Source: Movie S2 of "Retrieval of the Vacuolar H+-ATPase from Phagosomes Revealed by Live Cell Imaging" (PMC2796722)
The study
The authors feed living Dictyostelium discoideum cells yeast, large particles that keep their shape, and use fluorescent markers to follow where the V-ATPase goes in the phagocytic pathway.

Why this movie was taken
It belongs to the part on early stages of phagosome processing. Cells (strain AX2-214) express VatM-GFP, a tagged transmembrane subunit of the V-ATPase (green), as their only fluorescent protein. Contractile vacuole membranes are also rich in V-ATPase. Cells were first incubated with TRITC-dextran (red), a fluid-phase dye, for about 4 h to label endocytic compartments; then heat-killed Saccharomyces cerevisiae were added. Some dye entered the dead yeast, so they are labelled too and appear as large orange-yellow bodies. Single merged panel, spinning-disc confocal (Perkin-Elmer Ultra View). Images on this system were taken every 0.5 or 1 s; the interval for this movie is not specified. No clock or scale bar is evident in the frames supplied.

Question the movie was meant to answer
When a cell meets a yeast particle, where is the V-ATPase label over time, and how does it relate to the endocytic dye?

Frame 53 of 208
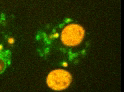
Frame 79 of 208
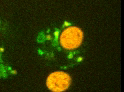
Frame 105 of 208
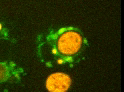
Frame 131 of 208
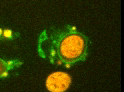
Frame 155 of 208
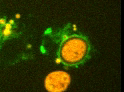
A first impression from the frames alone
A thin, faint pump line forms on the far side while vesicles crowd mainly the cell-facing side. Frames: from about 90 to 107 bright vesicles form a crescent on the cell-facing side, while the far side has a thin faint line and only a few separate spots. That line becomes a closed rim by about 109 to 114 and strengthens later. Inference: pump may enter the membrane at a local fusion zone and spread sideways, making delivery polarised and the rim largely diffusion-fed. Very small vesicles or out-of-focus docking could give the same picture.

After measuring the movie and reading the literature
Pump vesicles gather on phagosome's inner side first
In the one swallowed yeast that could be measured cleanly, pump-carrying vesicles crowded the side facing the cell interior and the outer side lit up later and more faintly, but tests for the pump sliding round in the membrane did not favour that idea.

A newly swallowed yeast in this Dictyostelium cell lies at the cell's edge, with nearly all pump-bearing vesicles on its inner side. In this one phagosome the first reader's picture is right. Inner and upper sectors are bright by frames 76-80, while the far side is near the level beside an uneaten yeast. A far ridge appears at about 85-95, stays at roughly a third of the near signal until about 125, then climbs. Median onset is frame 48-53 near and 89-105 far. The crowding starts earlier than reported, and near-side light is largely vesicles rather than membrane.

The interpretation did less well. Bleaching, actin and volume data would decide it and do not exist for this movie. A diffusion model driven from the arc edges explains 51-58% of the far-side variance. A uniform ramp explains 68-73%, and a simultaneous scaled copy of the edges 64-67%. Onset does rise with distance from the inner pole, but not beyond a circular-shift null (p 0.10-0.17). The far side brightens in two steps and receives its own spots at frames 83-105 and 132-137. Yet 12 of 25 far-arc angles showed no spot at onset, so local docking is not proven either. Lateral movement stays possible: LAMP1 is mobile in macrophage phagosomes, and the fitted rate is plausible.

Movie S1 repeats the one-sided cap, making 2 of 2 scorable phagosomes. It does not cleanly repeat the order. Once the yeast leaves its actin shell at about frame 64, the former far side lights as early as or before the former near side, and the cap then moves around the phagosome. A link to actin clearance was suggestive but not significant. S6 was not scorable.

The plainest reading is geometric: vesicles gather where the cytoplasm is, and the far side is the late, thin cup mouth, which the authors still call a cup at 46 s. Closure itself is not visible here.

The source paper reports clustering and then membrane labelling, and Figure 1B shows the crescent; the passages read do not discuss sides or spread. The nearest opened later work reports vesicle clustering and fusion with uneven rims. What is left as new is a side preference and a far-side delay in one phagosome: a small, real observation whose proposed mechanism is not supported.

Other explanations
A. Rim largely fed by diffusion from a near-side fusion zone (first reader), about 0.12. For: order in S2; best-fit D 3-5 px2/frame, about 0.08-0.14 um2/frame (about 0.17 um per pixel from the Fig 1B bar), is plausible; LAMP1 in macrophage phagosomes is mobile, t1/2 7.9 s for a 3 um spot. Against: R2 only 0.51-0.58, below a uniform linear ramp (0.68-0.73, two parameters) and a simultaneous scaled copy of the arc edges (0.64-0.67, one parameter); plateau then step; angular order not beyond the circular-shift null. Near membrane cannot be separated from docked vesicles. In S1 the rim stays uneven to frame 411 (lowest octant about 72, highest 142-187), though vesicles contribute.
B. Local docking of small or out-of-plane vesicles at the far side, about 0.23. For: far spots at 83-105 and 132-137; 13 of 25 far-arc angles had a bright spot or outer signal within 4 frames of onset; the paper's small dye-free vesicles. Against: 12 of 25 had none; the second step begins at about 128, before the clear vesicle at 132.
C. Blur, yeast halo or focus, about 0.05. Against: ridge at 3 px, control halo low.
Fixed near-side fusion zone: weakened by the S1 cap moving from about 300 to 90 deg over frames 83-180; phagosome rotation not excluded.

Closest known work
Nearest: PMC13143211 (opened, passages): Dictyostelium Rab7/VatM vesicles cluster and fuse with phagosomes from about 30 s; unevenness along the rim measured as variance. Left as new: only which side they favour and the far-side delay, in one S2 phagosome.
PMC2796722 (source, opened, passages): same movie; clustering then membrane label, no angular measurement found.
PMC6382210 (opened, passages): GFP-VatM on yeast phagosomes as a whole-ring average, which discards angle.
PMC5897098 (opened, passages): in macrophage frustrated phagosomes, LAMP1 and Rab7 are mobile by FRAP and excluded at the actin cuff at the mouth; same kind of process, different cell, cargo and an open phagosome.
PMC2172341 (Henry 2004, uniformity of phagosome maturation): tried, not available, so not tested.

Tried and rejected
Diffusion fit: beaten by simpler one- and two-parameter models. My earlier comparison with a uniform rise at R2 0.77 was unfair (one level per frame) and is replaced. Onset-angle correlation as proof of a front: fails the circular-shift null. A single convergence point at 330-350 deg: withdrawn. S1 as a replicate of the order: fails after frame 64; tracking jumps there as the yeast moves. Actin gating in S1: not significant. Cup-lip haze: confounded. Swapped frames at 103-105: not flagged by a neighbour-correlation test. First ridge script failed and was rerun. S6: not scorable.

